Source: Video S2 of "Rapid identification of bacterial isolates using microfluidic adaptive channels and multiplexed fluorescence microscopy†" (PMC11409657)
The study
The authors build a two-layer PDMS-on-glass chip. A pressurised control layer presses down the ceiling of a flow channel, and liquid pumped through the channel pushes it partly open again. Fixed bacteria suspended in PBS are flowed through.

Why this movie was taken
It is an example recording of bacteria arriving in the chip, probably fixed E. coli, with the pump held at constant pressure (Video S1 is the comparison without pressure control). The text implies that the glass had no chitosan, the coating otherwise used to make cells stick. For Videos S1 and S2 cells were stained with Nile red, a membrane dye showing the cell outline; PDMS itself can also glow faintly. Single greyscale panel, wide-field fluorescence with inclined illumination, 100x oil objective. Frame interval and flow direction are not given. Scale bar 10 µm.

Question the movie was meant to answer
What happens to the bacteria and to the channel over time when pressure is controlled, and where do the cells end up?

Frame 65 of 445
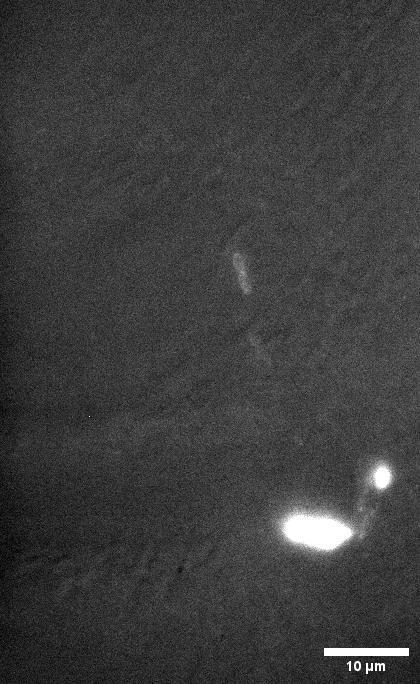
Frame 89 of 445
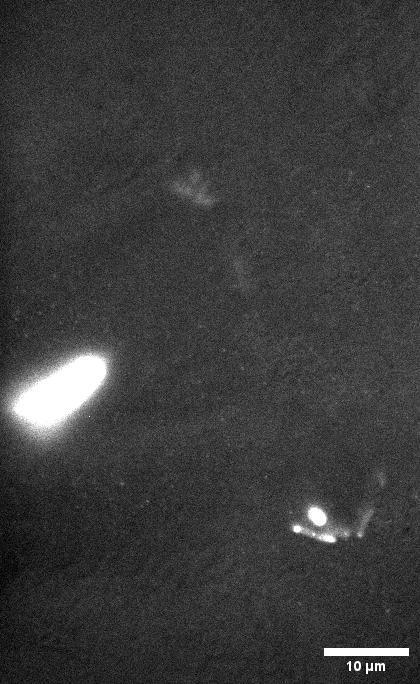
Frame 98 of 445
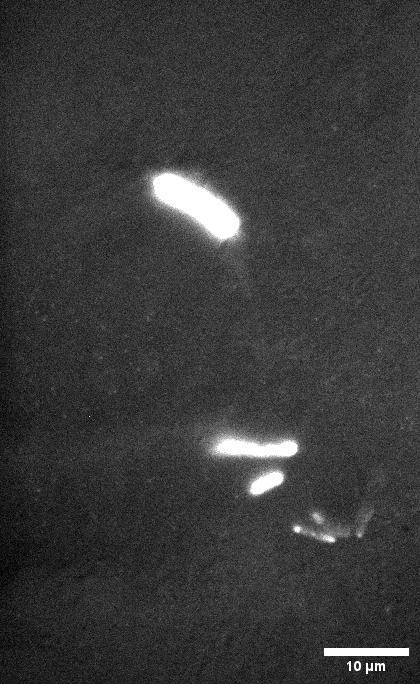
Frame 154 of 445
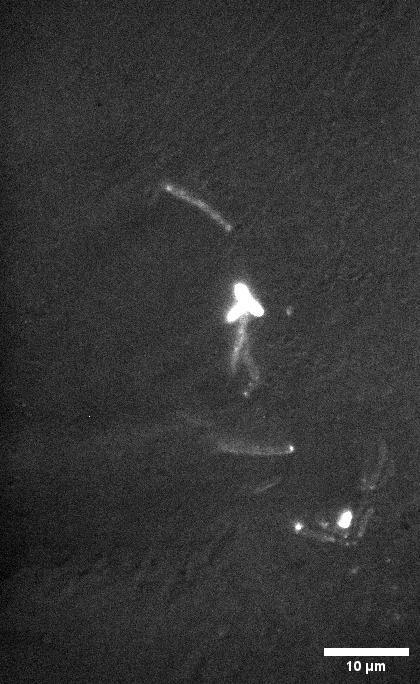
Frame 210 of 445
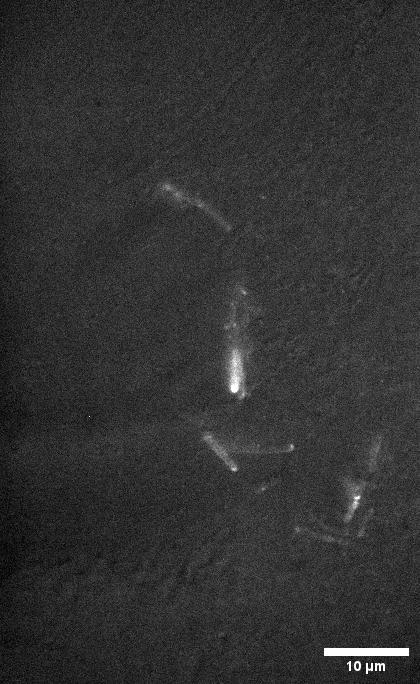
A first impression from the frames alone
The capture line steps upstream by several micrometres, then stops moving. Seen in frames: the first solitary rod (26) lies farthest from the entry side. The V rod (140) stops slightly closer to the entry side, and the rods at 203 and 210 closer still. Bodies at 289, 345 and 432 stop at nearly the same line as each other. By eye, the total retreat is about 4-5 µm, most of it before about 203. Older cells and wall texture do not shift with it, so stage drift is unlikely. This refines the summary's statement that the row keeps nearly the same position. Inference: held cells may build an upstream-growing barrier that saturates, or the gap may close slowly and then reach balance with the control pressure. The lower segment is a counterexample to a uniform retreat: later bodies there (318, 396) stop farther downstream than the long body of 98. The process may therefore be local.

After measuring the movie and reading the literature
Later trapped bacteria tend to stop farther upstream
In a squeezed microchannel, later bacteria in one stretch of the row tended to stop a few micrometres upstream of earlier ones while the visible wall pattern hardly moved after the early frames; pile-up against held cells is the likely but untested cause, and the movie cannot show whether the creep stops.

The cause of this retreat is untested: a dilute control, gap height and pump pressure are all missing. The claim that it stops is not established either.

What is seen concerns one segment of one movie. Fixed rod-shaped bacteria flow left to right beneath a pressed-down silicone ceiling. Among 17 middle-segment arrivals, resting lines shift upstream by about 4.9 µm. The later body is upstream in 51 of 57 row-sharing pairs, and shuffling arrival times gives p=0.0006. The order is loose: 12 of 14 testable arrivals lie upstream of all earlier footprints in their rows, while those of frames 206 and 326 lie downstream. Cell length, angle and bright-width do not explain the trend. True cell thickness could not be measured.

The field did not drift along. After frame 116 the wall texture stays within 0.1 µm, and 14 arrivals from frame 130 on still retreat, p=0.006. Earlier, two non-uniform texture jumps reached about half a micrometre, so the first step may include a change of the ceiling. With the 10 arrivals from frame 200 on, the trend alone gives p=0.084, and models with or without a plateau fit alike. Slowing, stopping and steady retreat cannot be separated.

Ordinary pile-up is the most likely reading, at about 60%. Twelve of 16 later arrivals come within 1.2 µm of an older centreline, and in 6 of 8 checked pairs the older body remains detectable in place. A dense bright-field movie shows a packed bed growing upstream by about 12 µm. Against a neat barrier, 7 of 16 arrivals almost coincide with or cross an older centreline, two older bodies were not detected after a later arrival, and arrival number fits no better than time.

Slow gap closure stays open at about 28%. The paper's own calibration is 8.8 µm of height per bar, so a small pressure change might suffice. Still wall texture argues against it, but texture records sideways motion, not height, and my calibration from the movie without pressure control is crude.

The paper describes quasi-static geometry, cells ending at the boundary without chitosan, and a keystone effect; Figs 1-3 and S3-S4 show no arrival-ordered stopping position. Upstream clog growth in tapered channels at constant pressure is already published (PMC9803713). What remains is a small single-cell example, not replicated in a second dilute movie.

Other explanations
Gap closure or pressure relaxation, about 28%. For: Fig. S3b gives 8.8 µm height per bar, so 0.01 bar would change the gap by about 0.09 µm (inference), perhaps enough to move the stop line; Fig. 2 reports a 16 µm boundary shift at higher pressure; early texture jumps show something changed, and the first three arrivals precede the settled texture. Against: texture static within 0.09 µm after frame 116, whereas s002 has roughly 9 px texture shift per roughly 120 px front shift; that calibration is crude and lateral texture is not gap height. Small particles still stop at x about 278-289 at frames 146 and 361 (n=2).
Cell thickness, orientation or chance, about 10%: length, angle and bright-width do not explain it, but true thickness is unmeasured and width is bloom-limited.
Glare or centroid bias, about 2%: most centrelines were taken after fading; 432 was measured 10-13 frames after arrival.
Stage drift, <1%: checks.

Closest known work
Nearest, opened in passages: PMC9803713, rigid particles in tapered microchannels at constant driving pressure; sieving starts a clog whose front grows upstream. Same: later particles stop upstream of a sieved start. Differs: rigid spheres, fixed walls, many particles. What is left as new is only a single-cell description with bacteria under a soft ceiling, in one movie. PMC4980593 (opened in passages): particles deposit upstream of microfilters, whereas E. coli alone form downstream streamers; the present trapped cells resemble the particles. PMC11409657 (source, opened). PMC7019989 (search opening only), PMC7804001 and PMC8213765 (search openings only): pneumatic sieve valve and filter cakes.

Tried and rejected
Stage drift: rejected. Cell length, angle and bright-width as the cause of the trend: rejected for these proxies. Plateau versus steady retreat: undecided. Retreat after frame 200 alone: p=0.084, not established. Lower-segment counterexample: unlike places. Neat side-by-side stacking: not supported, 7 of 16 nearly overlap an older centreline. Tracking settled bodies for pushing: unreliable (errors mostly >0.4 once cells bleached or overlapped), no claim. Texture calibration in s002: crude, registration fails late. Contact count lacks a null.

